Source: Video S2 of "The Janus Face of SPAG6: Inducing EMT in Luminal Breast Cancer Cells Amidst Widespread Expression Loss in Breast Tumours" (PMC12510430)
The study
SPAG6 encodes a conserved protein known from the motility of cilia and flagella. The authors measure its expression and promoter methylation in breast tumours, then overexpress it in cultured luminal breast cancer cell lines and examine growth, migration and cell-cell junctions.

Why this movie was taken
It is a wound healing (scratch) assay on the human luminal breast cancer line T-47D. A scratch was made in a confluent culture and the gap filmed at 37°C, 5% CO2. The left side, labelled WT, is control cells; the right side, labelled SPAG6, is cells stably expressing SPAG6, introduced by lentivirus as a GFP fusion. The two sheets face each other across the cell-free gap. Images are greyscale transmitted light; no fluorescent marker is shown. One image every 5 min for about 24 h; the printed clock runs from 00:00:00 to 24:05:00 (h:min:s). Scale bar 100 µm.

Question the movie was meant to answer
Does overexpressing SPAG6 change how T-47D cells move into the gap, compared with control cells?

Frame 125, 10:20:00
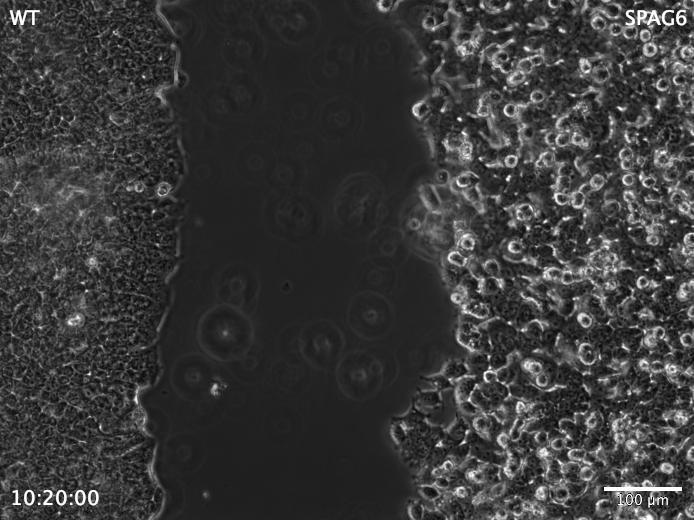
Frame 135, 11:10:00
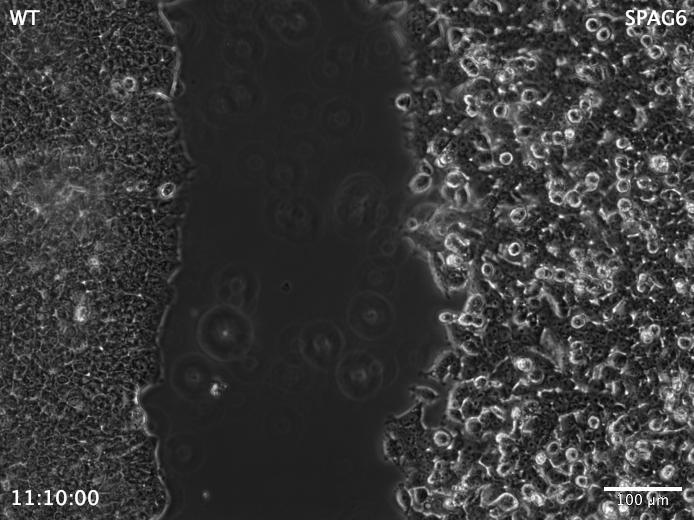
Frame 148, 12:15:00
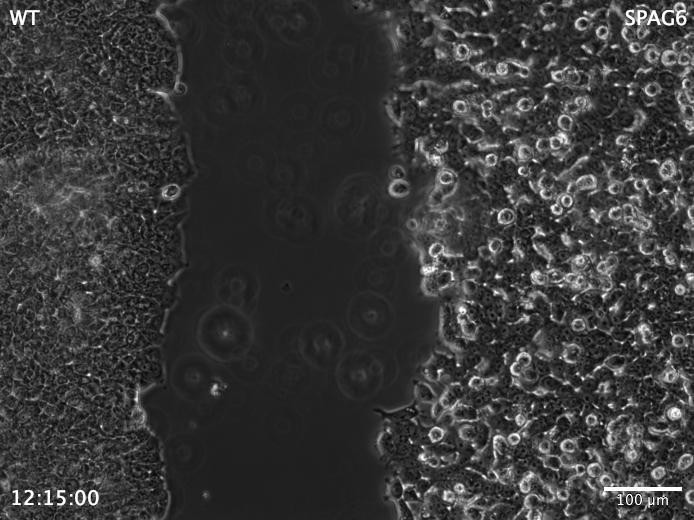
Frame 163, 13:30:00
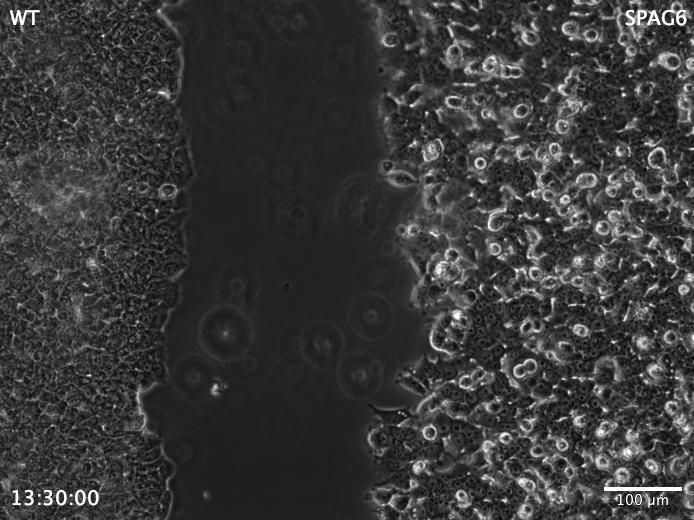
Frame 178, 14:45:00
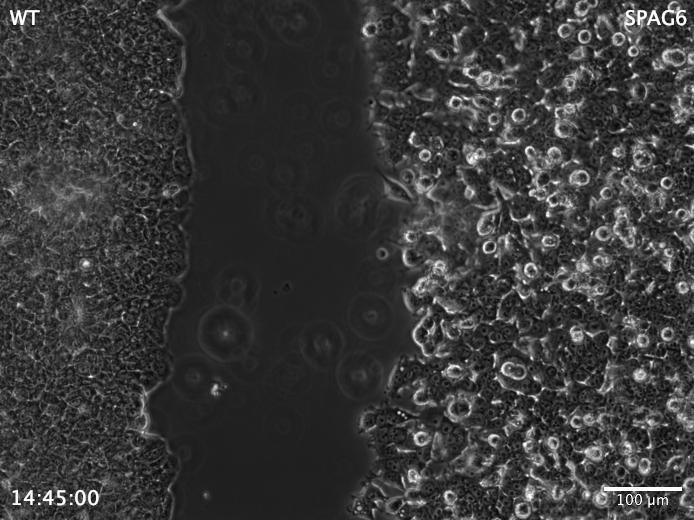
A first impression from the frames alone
Rounded doublets may become single cell-in-cell bodies (possible entosis). Seen: behind the upper front, two or three touching rounded cells at about 10:20-11:10 seem to resolve into one large oval by 11:40-13:30, a single rounder ring by about 15:05, and a body with a ring inside a ring by 17:50-20:00. It keeps its place among its neighbours and does not spread. Independently, the doublet behind the old recess draws into one oval outline by 14:45 and then a rounder body (notes 11-12). Established: poorly attached breast carcinoma cells such as MCF-7 can invade a neighbour by entosis, driven by E-cadherin and RhoA, giving ring-in-ring profiles. Inference: the many weakly attached SPAG6 cells that still have cadherin could favour this. If so, some rounded cells are lost by engulfment rather than by spreading, and persistent E-cadherin would argue against simple junction loss. Defocus, overlap or one partner moving away could give the same picture.

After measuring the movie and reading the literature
Paired round cells overlap; engulfment not shown
Two of two groups of rounded breast cancer cells do come to look like one body, but one of the two pairs had already seemed to merge and come apart twice, so a merged outline in this movie does not show that one cell has swallowed another, and one late body remains undecided.

First, the limits. Whether one cell is inside another needs a membrane label or z-stack, and neither exists for this movie. A sheet-wide survey I hoped would show that mergers usually reverse failed its own control: 20 of 39 merge-like endings were followed by a new ring, but so were 182 of 398 ordinary endings. What follows rests on two sites.

The first reader proposed that two groups of rounded SPAG6 cells each become one cell inside another. The outlines do merge at 2 of 2 sites.

Behind the upper front (site A), two rings in one oval (f161-177, about 510 µm²) become one clean ring by f186. The lost partner dims and turns granular as it goes. The ring of the chain measured about 310 µm² before and the body about 335 µm² long afterwards, close to one cell. Against this, it measured 365-409 µm² at f184-208, in the upper tenth or so of isolated rings (median 255, n=93), and never visibly split again. A small swallowed partner is possible.

Behind the old recess (site B), the pair's earlier history was hidden by sparse stills. It is two cells at f101-112, one ring or ring-in-ring at 113-121, two at 122-134, one at 135-140, and two again until 189; the long axis alternates between about 22 and 30-37 µm. Two of three apparent mergers of this pair reversed. So here a ring in a ring can be overlap. The third time, the pair compacts, flattens into the sheet (f217-229) and then shows a crescent-edged ring inside a smooth larger disc (f232-266). That one body looks like cell-in-cell and I cannot exclude it; a dome on a flat cell, a vacuole or a binucleate cell would look alike. 'Does not spread' is wrong for B.

The suggested mechanism, persistent E-cadherin, is contradicted: the band is absent in T-47D SPAG6 and junctional stain nearly so. Breast lines lacking E- and P-cadherin do not form these structures. Retained β-catenin and an E-cadherin-independent form in liver cells leave a route open.

In Video S1 (MCF-7), similar still profiles appear on control and SPAG6 sides, so nothing points to SPAG6; MCF-7 is known for adherent entosis. T-47D control has too few rounded cells to compare.

The paper does not report mergers (text, Figs 2-7, supplement). Verdict: real outlines, engulfment not shown, overlap the likelier reading at about 55-65%, one late body undecided.

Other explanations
1. Entosis / true cell-in-cell. For: B f232-266 has a crescent and smooth disc for about 3 h; A's brief enlargement and later inner texture; adherent MCF-7 is known to do it. Against: two reversals at B; no E-cadherin band in T-47D SPAG6 and almost no junctional signal; breast lines without E- and P-cadherin do not form such structures. Not closed: β-catenin stays at junctions, P-cadherin is not reported in what I read, and an E-cadherin-independent form exists in liver cancer cells. Likelihood about 15% at A, 25% at B.

2. Single cell with a large vacuole, or a dome with a thin skirt (B f232-266). For: same phase picture. Against: an extra nucleolus-like spot at f218-237. About 12% at B.

3. Sisters re-joining, binucleate cell or fusion. For: common outline at f217-226, perhaps two nucleoli. Against: no lineage before f98, no membrane marker. About 5-10%.

4. Division misread. Bright compact rings at f113-121 and 135-140 look mitotic, but each follows a two-lobed state and two divisions in about 2 h are implausible. Under 5%.

5. Partner death or departure at A: dims and granulates at f178-185; no debris seen leaving. About 10-15%.

6. Drift, focus or splice: smooth drift, no jumps. Under 3%.

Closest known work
Nearest: PMC5505699 (passages opened): mitosis-driven entosis in adherent MCF-7 and HCT116. Same: adherent carcinoma cells in time-lapse, a rounded cell meeting a neighbour. Differs: cell-body and DNA stains with confocal images show internalisation; no T-47D or SPAG6 in the passages read. What would be left as new is only the T-47D/SPAG6, E-cadherin-poor setting, and internalisation is not shown here.

PMC4648412 (passages opened): breast lines lacking E- and P-cadherin fail to form homotypic cell-in-cell; argues against the proposed mechanism.

PMC10787830 (passages opened): entosis independent of E-cadherin after Rnd3 loss in liver cancer cells; keeps the route open.

PMC7563411, PMC10418304, PMC10907354: search abstracts only, not opened. A search for SPAG6 with entosis or cell-in-cell returned no SPAG6 paper among its results.

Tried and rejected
1. Sheet-wide merge/re-split survey as support for overlap (20 of 39): rejected. It exceeds non-merging close pairs (19 of 65) but matches ordinary track ends (182 of 398), so it mostly reflects rings dropping in and out of detection. The earlier 18% random-track control was too easy.
2. Final size of A as proof that nothing was engulfed: weakened. Final area is near the starting ring's, but at f184-208 it was 365-409 µm² against an isolated-ring median of 255 (n=93).
3. Ring-fit kymographs: usable for A, unreliable for B f188-230.
4. Bright-core count as a ring-in-ring score: does not separate inner bodies from overlap or nuclear focus.
5. T-47D control side as the negative: almost no rounded cells, so no absence test is possible.
6. S1 profiles: entry not followed; no rate for either side.

